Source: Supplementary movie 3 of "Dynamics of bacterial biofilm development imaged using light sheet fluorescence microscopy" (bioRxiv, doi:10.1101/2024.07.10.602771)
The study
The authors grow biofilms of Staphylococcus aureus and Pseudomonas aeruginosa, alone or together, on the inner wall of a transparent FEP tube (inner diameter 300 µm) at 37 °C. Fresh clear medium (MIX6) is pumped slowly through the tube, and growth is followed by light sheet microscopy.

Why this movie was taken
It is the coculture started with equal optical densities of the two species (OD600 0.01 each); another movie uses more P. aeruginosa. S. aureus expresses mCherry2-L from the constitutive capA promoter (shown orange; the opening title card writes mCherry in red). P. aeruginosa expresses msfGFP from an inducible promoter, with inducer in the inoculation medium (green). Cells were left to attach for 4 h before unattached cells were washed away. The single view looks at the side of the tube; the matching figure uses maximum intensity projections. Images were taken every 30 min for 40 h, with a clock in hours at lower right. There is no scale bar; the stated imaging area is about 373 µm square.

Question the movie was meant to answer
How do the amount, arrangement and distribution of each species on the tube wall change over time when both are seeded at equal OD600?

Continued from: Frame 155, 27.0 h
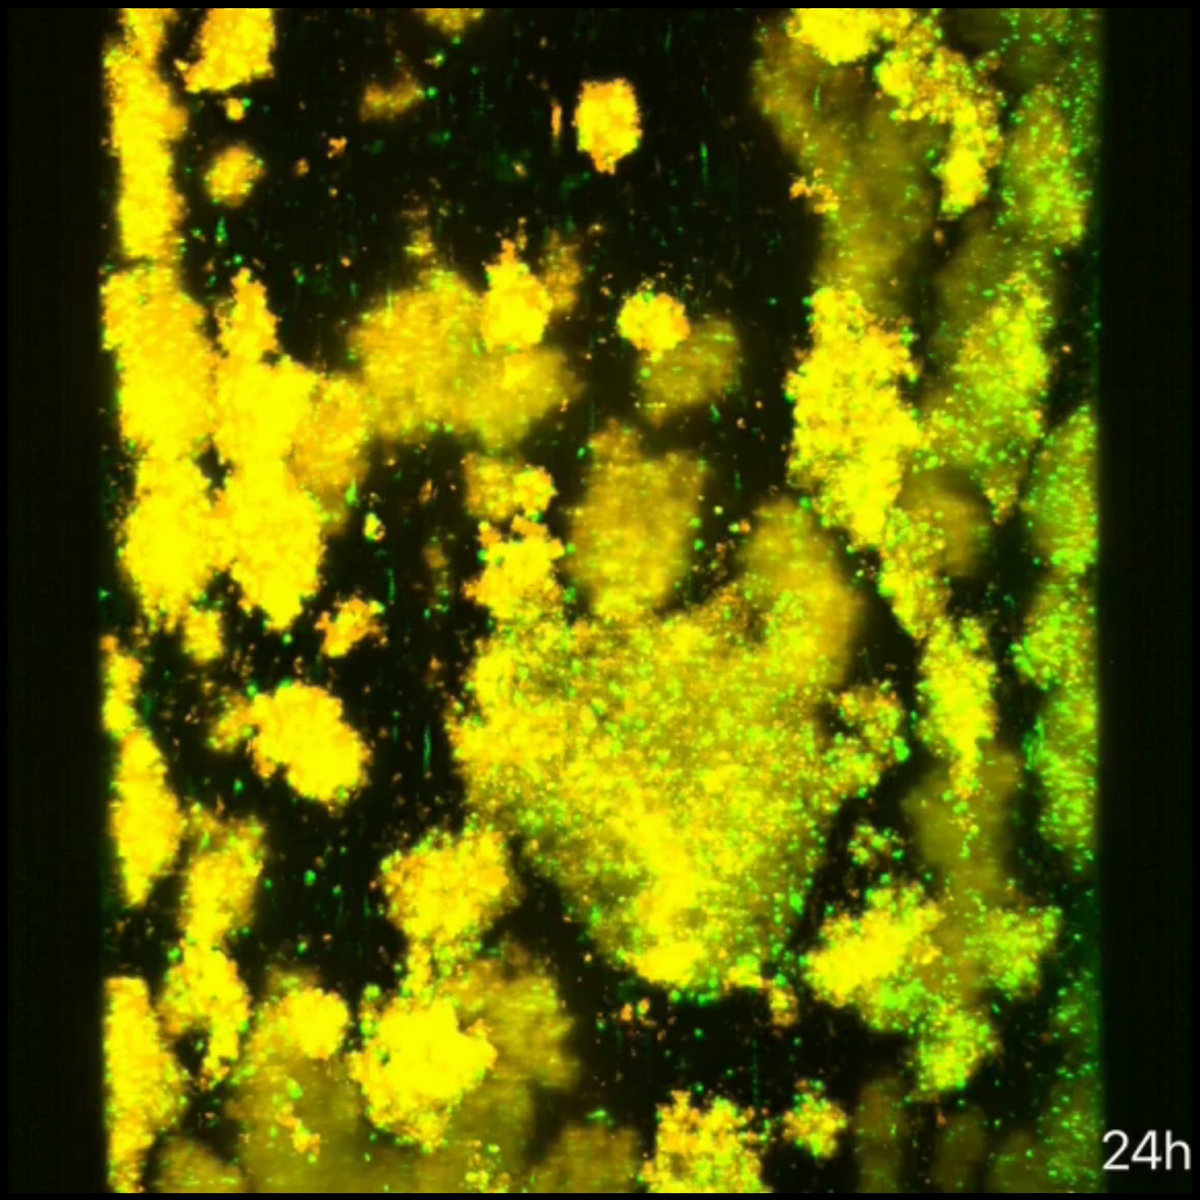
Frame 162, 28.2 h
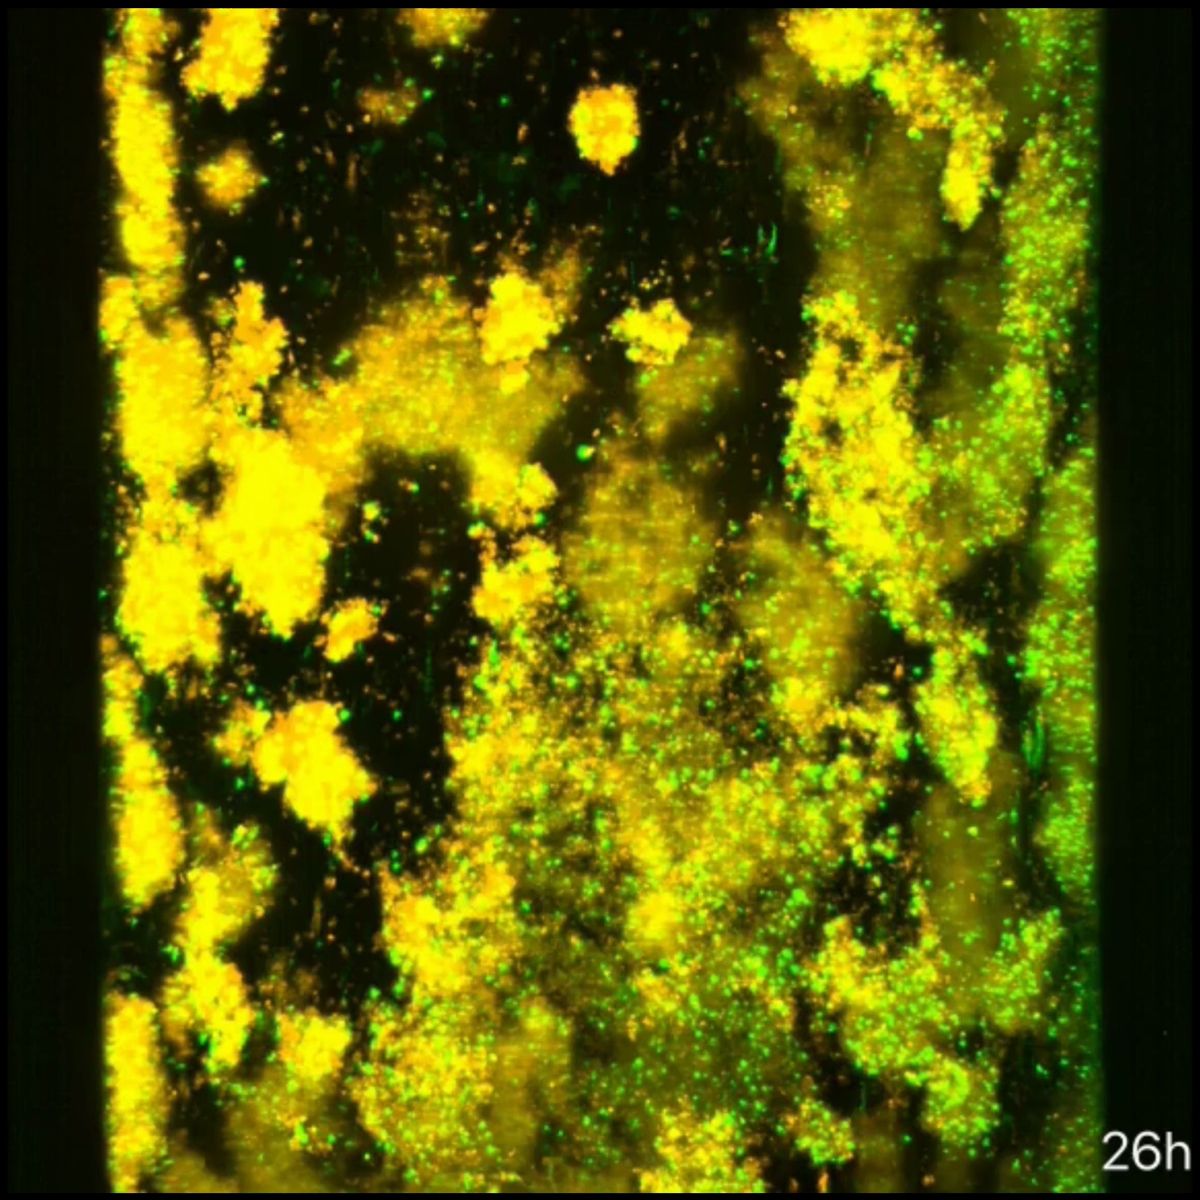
The largest S. aureus biofilm now fails as a loose, mixed mass and spreads downstream. Between 24 and 25 h on the movie's clock it mostly becomes grainier; then, within about one 30 min step, its downstream front crosses a 20–40 µm gap and begins engulfing neighbouring clusters, while its upstream half opens into dark, speckled gaps. Spreading at one end while the other thins points to redistribution by flow rather than growth, probably of a weakened matrix yielding after slow creep.

The new downstream sheet has dim mCherry2-L and abundant GFP points, so P. aeruginosa is carried along or enriched there; thinner S. aureus may also unmask cells already present. A cluster on the P. aeruginosa-rich flank becomes perforated, whereas several GFP-poor clusters stay compact. That makes a P. aeruginosa contribution through invasion or secreted factors more plausible; in another coculture, P. aeruginosa using type IV pili invades and disrupts S. aureus colonies even without its main anti-staphylococcal secretions (PMC11389416). S. aureus's own dispersal remains possible and killing is unproven. Loose specks of both species multiply over the bare wall, consistent with shedding.

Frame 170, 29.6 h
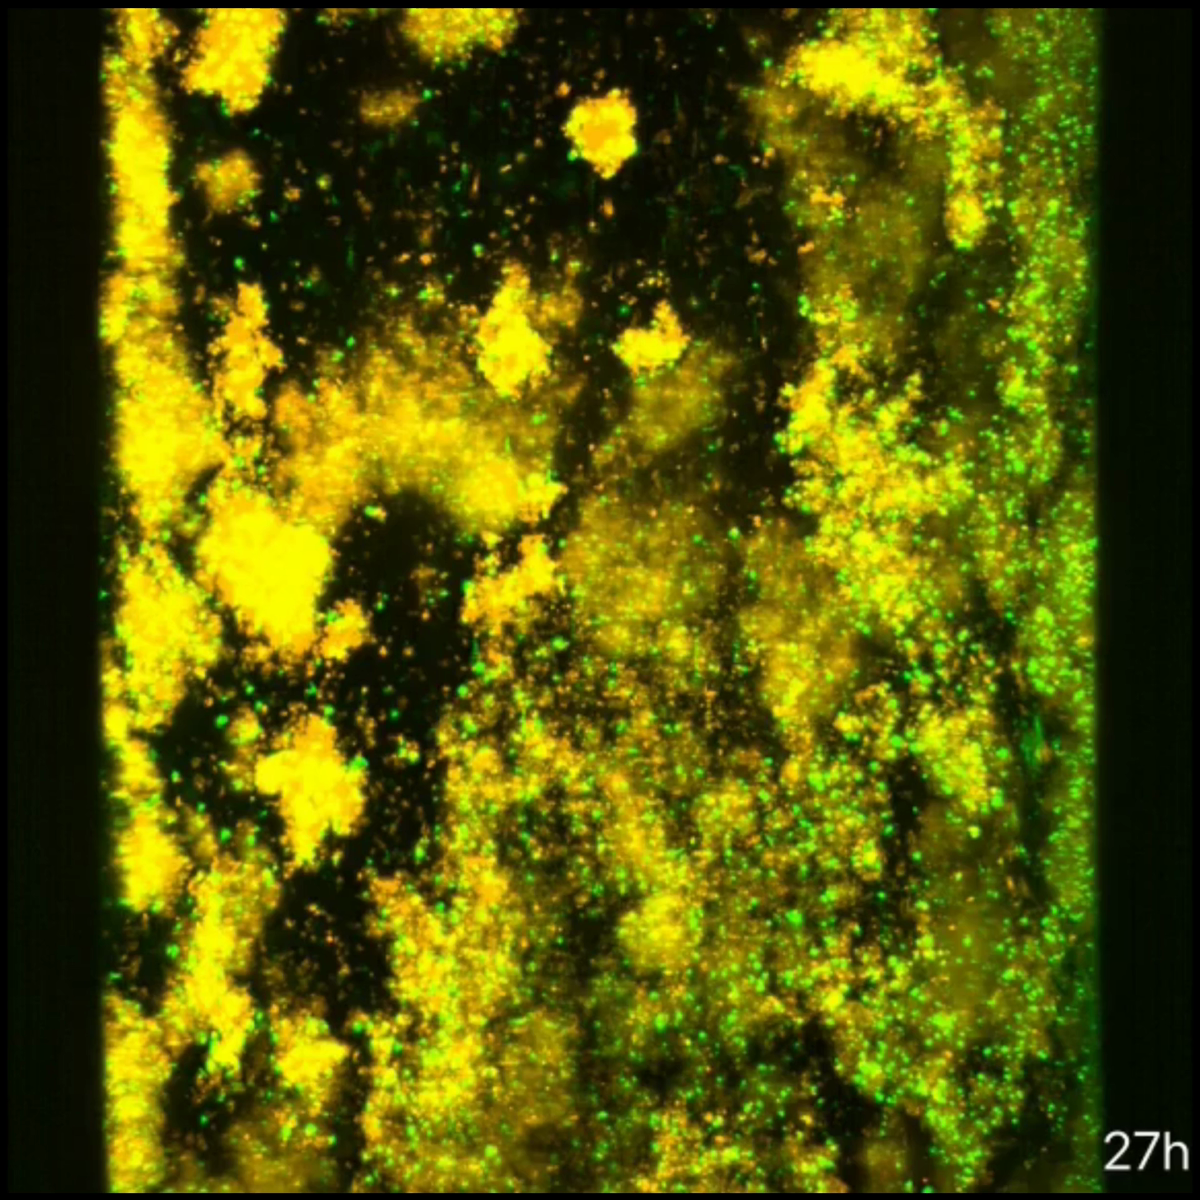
The S. aureus-based biofilm is coming apart more widely, shifting from slumping as a mass to crumbling into small clumps. By about 27 h on the movie's clock, the downstream sheet has become a grainy mixture of mCherry2-L clumps and GFP points, with dark gaps opening between them. The perforated cluster on the P. aeruginosa-rich flank loses its clear outline and spreads into its neighbours. Weakened cohesion between cells would explain this, with flow carrying loosened pieces away, though the total loss cannot be measured because the sheet reaches the edge of the view.

Adhesion is also failing where GFP is sparse. The large bright cluster there pulls in its upstream end by roughly 15–20 µm, mostly in the last step, and advances slightly until it touches a nearly stationary small neighbour. A deeper mass creeps the same way, and gaps widen along that flank. This weakens the case that breakdown depends on locally abundant P. aeruginosa; soluble factors, S. aureus dispersal and shear remain possible. P. aeruginosa specks multiply over nearby bare wall, perhaps released or newly settled, while the small isolated S. aureus cluster stays compact.

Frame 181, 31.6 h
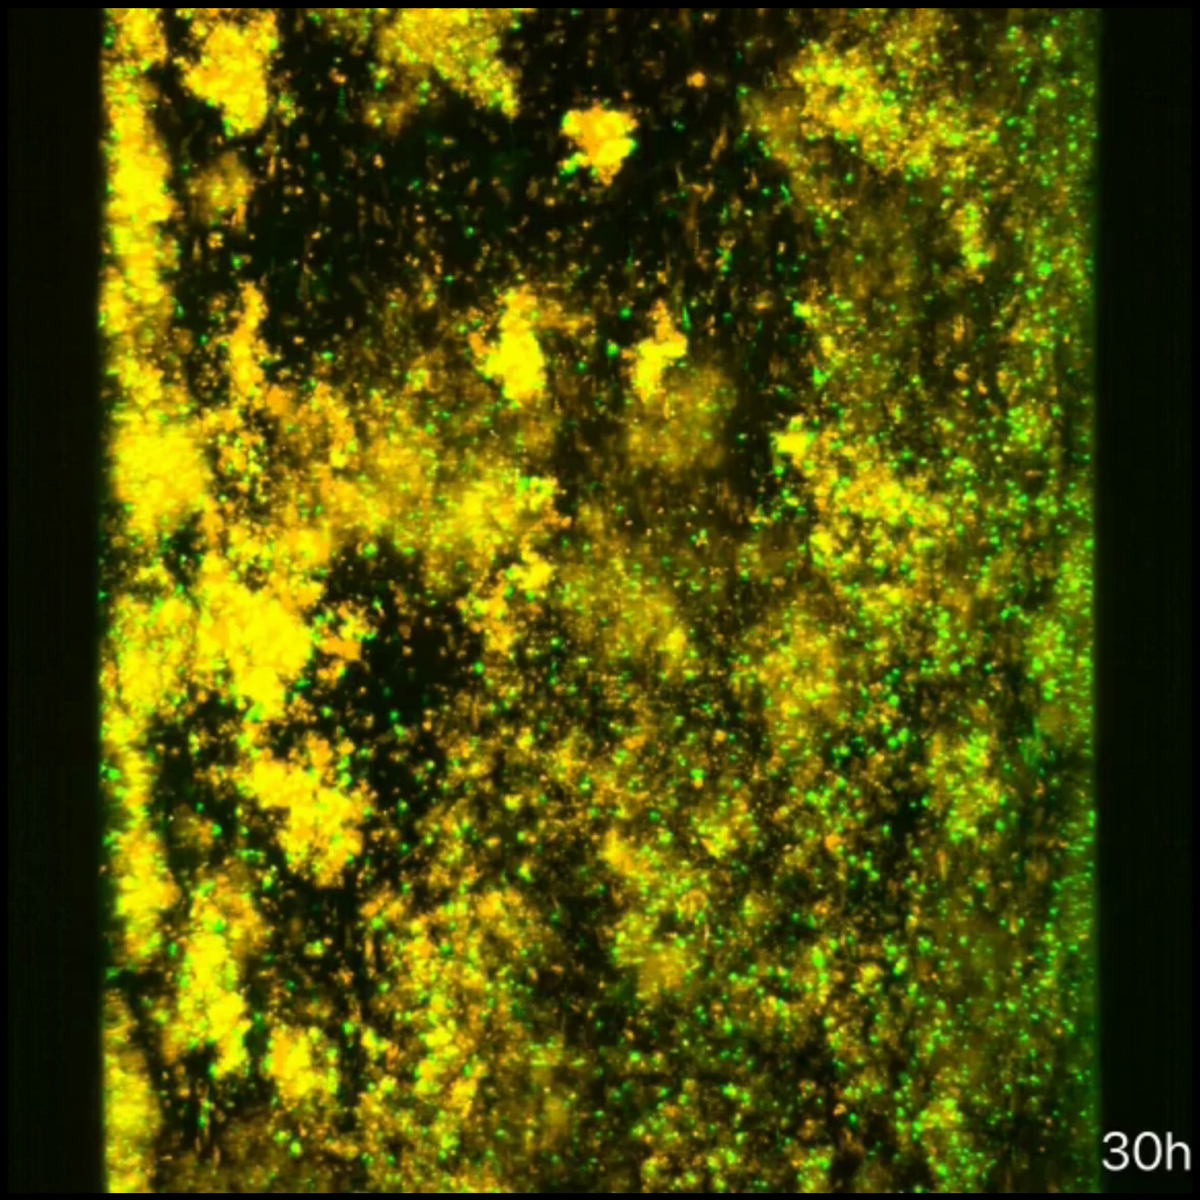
The S. aureus-based biofilm is now breaking down to single cells and tiny clumps, even where GFP is sparse. The large GFP-poor cluster, still compact at about 28 h on the movie's clock, loses its smooth edge, advances its downstream end by some 15–20 µm and merges with the mass along the tube's side. Its edges crumble as it moves, so both wall adhesion and cell-to-cell cohesion are probably weakening.

The mixed downstream sheet loosens further into fine mCherry2-L and GFP specks. Similar specks, some stretched along the flow, multiply over formerly bare wall, consistent with fragments being shed, dragged and perhaps resettling. Even the small isolated cluster, compact until now, becomes trimmed and irregular.

P. aeruginosa stays scattered rather than building dense colonies in the opened space, so S. aureus's losses bring no clear takeover. The tube-wide erosion fits soluble matrix-degrading factors from either species, or S. aureus's own dispersal, acting with shear; S. aureus death is not demonstrated.

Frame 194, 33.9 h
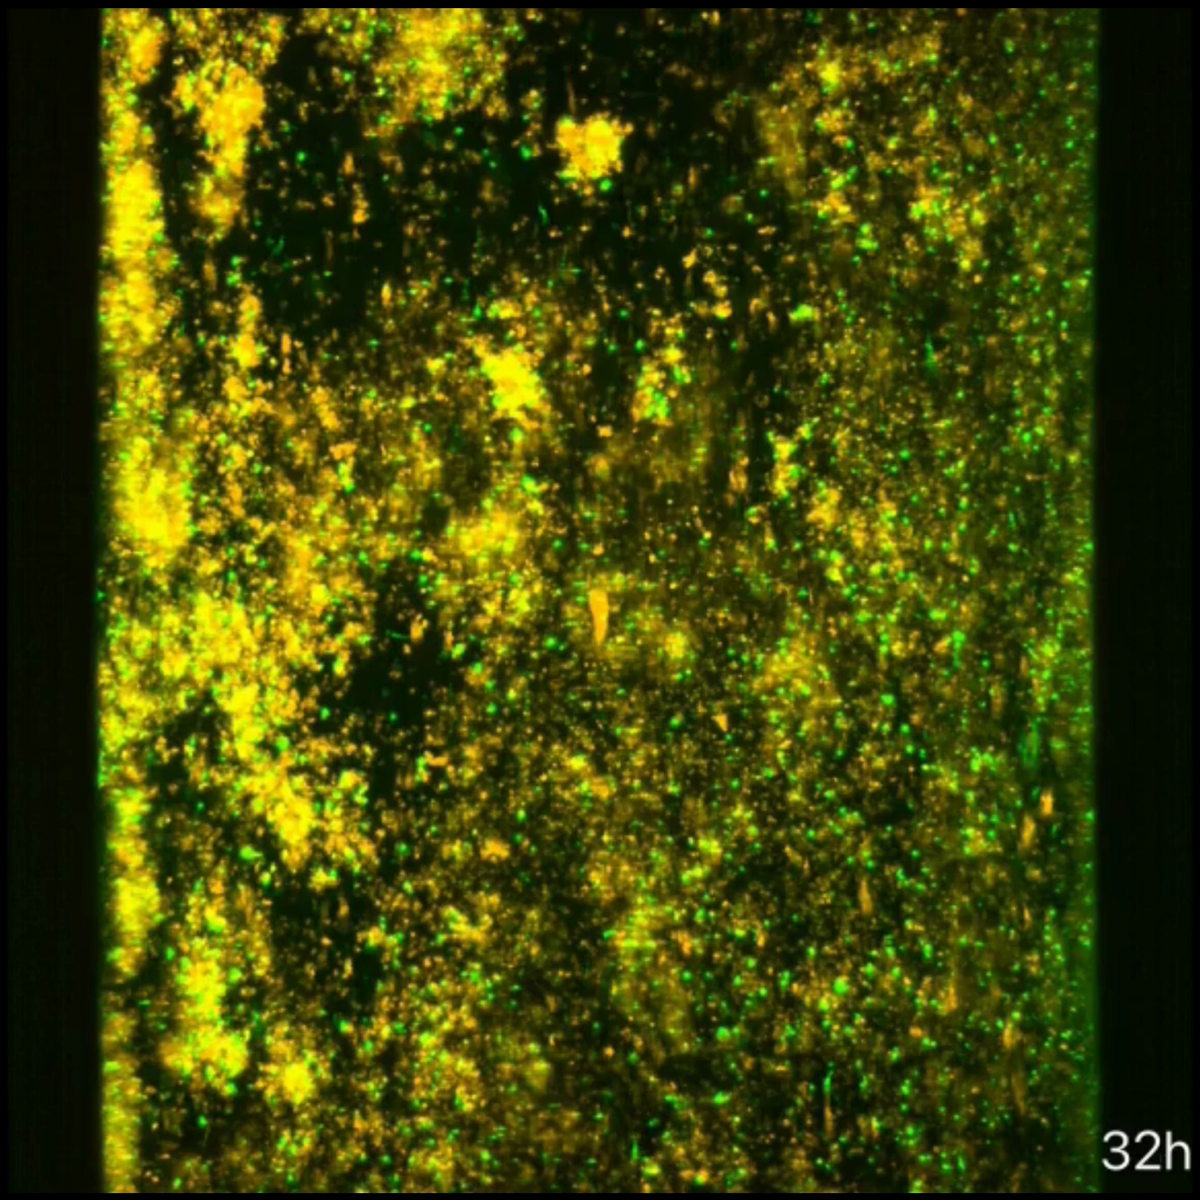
The S. aureus biofilm keeps crumbling, now by gradual erosion rather than sudden slumping. The large GFP-poor mass loses its dense, saturated core step by step, becoming a porous collection of small mCherry2-L clumps, while the cluster just downstream narrows and frays. On the P. aeruginosa-rich flank, the remaining lumps thin into a fine speckled layer. Such uneven thinning points to lost cohesion and biomass more than display scaling, although reduced expression could also lower the signal.

Flow probably carries the pieces off: a cluster upstream stretches along the tube, and an elongated clump about 17 µm long appears only in the last step, either in transit or briefly caught. One of two neighbouring small clusters breaks into fragments, while the other shifts slightly downstream. The isolated cluster remains compact, so local adhesion or matrix still matters.

P. aeruginosa gains little obvious ground. Its GFP points stay scattered among S. aureus remnants, and the dark gaps remain sparsely occupied, so dispersal is still better supported than takeover or killing.

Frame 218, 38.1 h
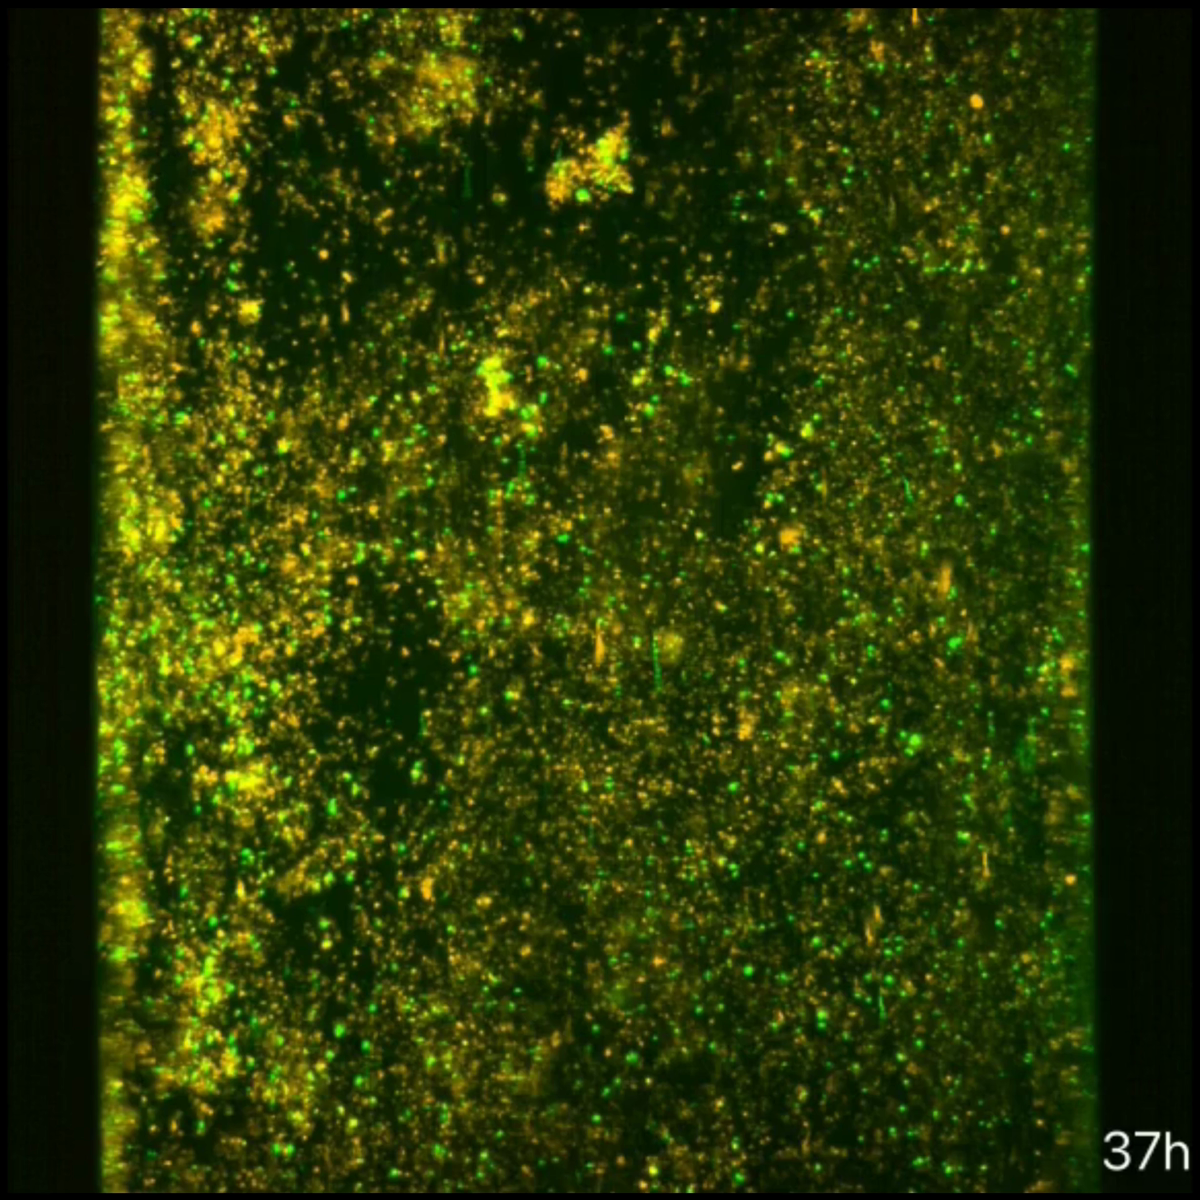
S. aureus is losing nearly all its remaining three-dimensional structure, leaving a thin, open scatter of cells and tiny clumps. By 37 h on the movie's clock, the GFP-poor mass has crumbled gradually into separate mCherry2-L specks. One of two neighbouring small clusters shrinks to a narrow remnant, and the other is reduced to scattered points. The isolated cluster gives way too: its edges erode and, from about 36 h, it becomes indented and then notched, so its persistence was only a delay. General mCherry2-L dimming may partly reflect photobleaching or display changes, but the broken outlines support real loss of cohesion and biomass.

The surviving specks do not visibly rebuild clusters, unlike the rapid expansion at 1–3 h. Continued shedding, a dispersal state that prevents daughters sticking, or growth inhibition by P. aeruginosa could explain this.

P. aeruginosa holds up better than S. aureus. Mean mCherry2-L falls by more than a third, while mean GFP stays level, raising the GFP share of the signal. Distinct GFP points become fewer, but diffuse GFP rises over the wall, even in the dark gaps, without a matching rise outside the tube. It could come from a thin layer of unresolved cells, released reporter or another green fluorescence, so P. aeruginosa gains in relative terms without building dense colonies.

